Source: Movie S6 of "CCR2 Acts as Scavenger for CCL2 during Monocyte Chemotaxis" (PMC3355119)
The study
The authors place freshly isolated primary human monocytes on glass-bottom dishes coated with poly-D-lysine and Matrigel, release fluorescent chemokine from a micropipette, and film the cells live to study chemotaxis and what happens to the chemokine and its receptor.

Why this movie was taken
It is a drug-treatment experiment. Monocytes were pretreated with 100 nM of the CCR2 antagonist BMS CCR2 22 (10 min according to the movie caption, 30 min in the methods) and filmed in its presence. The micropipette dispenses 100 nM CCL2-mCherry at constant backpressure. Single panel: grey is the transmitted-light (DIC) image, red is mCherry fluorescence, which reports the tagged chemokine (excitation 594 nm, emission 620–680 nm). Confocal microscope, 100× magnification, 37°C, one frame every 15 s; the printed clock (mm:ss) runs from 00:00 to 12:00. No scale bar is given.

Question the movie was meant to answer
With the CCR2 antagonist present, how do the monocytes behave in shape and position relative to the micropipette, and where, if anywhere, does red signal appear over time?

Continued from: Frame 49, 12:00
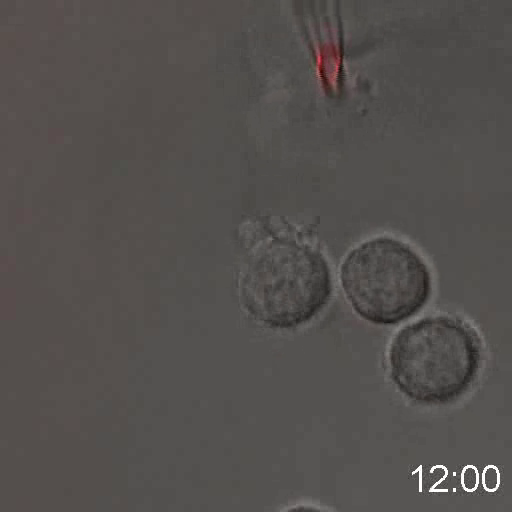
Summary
Monocytes normally read CCL2 through CCR2. In other work, this receptor polarises actin toward the source and carries bound chemokine into endosomes. Here, with CCR2 antagonised, the three fully visible monocytes stay rounded for twelve minutes but keep remodelling their surfaces, probably through actin ruffling, blebbing and cortical contraction. The rough-edged cell is the most active. It shifts about a fifth to a quarter of its diameter toward the source side in the first 45 seconds, then stops. Its protrusion is a small lobe at 00:00, a thin sheet by 01:45, a folded knob at 02:15, a cone at 06:00, a knob again by 07:30 and a source-facing crest at 12:00, and it never becomes a stable lamella. This cell also closes and reopens its gap to the neighbour several times. The third cell raises brief ruffles at shifting sites (02:15, 04:15, 08:45), while the neighbour returns repeatedly to a near-circle. CCL2-mCherry stays in the pipette tip and on nearby material, so surface motility persists without visible uptake.

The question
With the antagonist present, the monocytes stay round, form no lasting front and do not reach the pipette. The rough-edged cell ends about a third of its diameter nearer the source's side of the field, but not steadily: it gains more than half of this by 00:45, slips back by 07:30 and edges forward again from about 08:15. The neighbour drifts slightly away and the third cell barely shifts. The pipette circles slowly, coming nearest about every two and a half minutes, which accounts for most other changes in distance. CCL2-mCherry appears only in the tip and nearby debris, with no distinct cellular rim or puncta at any time.

In the companion movies, untreated monocytes polarise and hold puncta within about three to four minutes, pertussis-toxin-treated cells hold puncta without migrating, and wortmannin-treated cells do both. Losing uptake as well as migration therefore points to a block at CCR2 itself, upstream of Gi or PI3K signalling. Cautions remain: three cells are few, at least one untreated cell also stays round late in its movie, mCherry is shown about half as bright here as in the untreated movie so weak uptake could be missed, and nothing measures the dose at the cells.

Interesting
One flank of the rough-edged cell keeps producing the protrusion, from 00:00 to 12:00. It may mark an intrinsic polarity site or a weak cortical region. I am confident that it persists, but not of the cause, and without frames before the pipette arrived it could also reflect residual CCR2 signalling. Imaging F-actin, myosin II and a membrane marker, with and without CCL2, would separate these.

The rough-edged cell and its neighbour touch, separate (07:00, 09:30) and approach again (11:00), with both cells moving at 09:30. This could reflect weak, reversible adhesion or mere jostling. The gap changes are clear, but adhesion is a guess. Blocking integrins, or comparing paired with isolated cells, would test it.

The third cell's folds form a ring around a dark spot at 11:15, which shifts inward and fades by 11:45, and the neighbour holds a similar dark spot inside its folded margin from 09:00 to about 10:30. These might be macropinosomes, which could form without CCR2, but my confidence is low because a collapsing fold would look similar. Fluorescent dextran in the medium would test for uptake, with macropinocytosis inhibitors as a control.

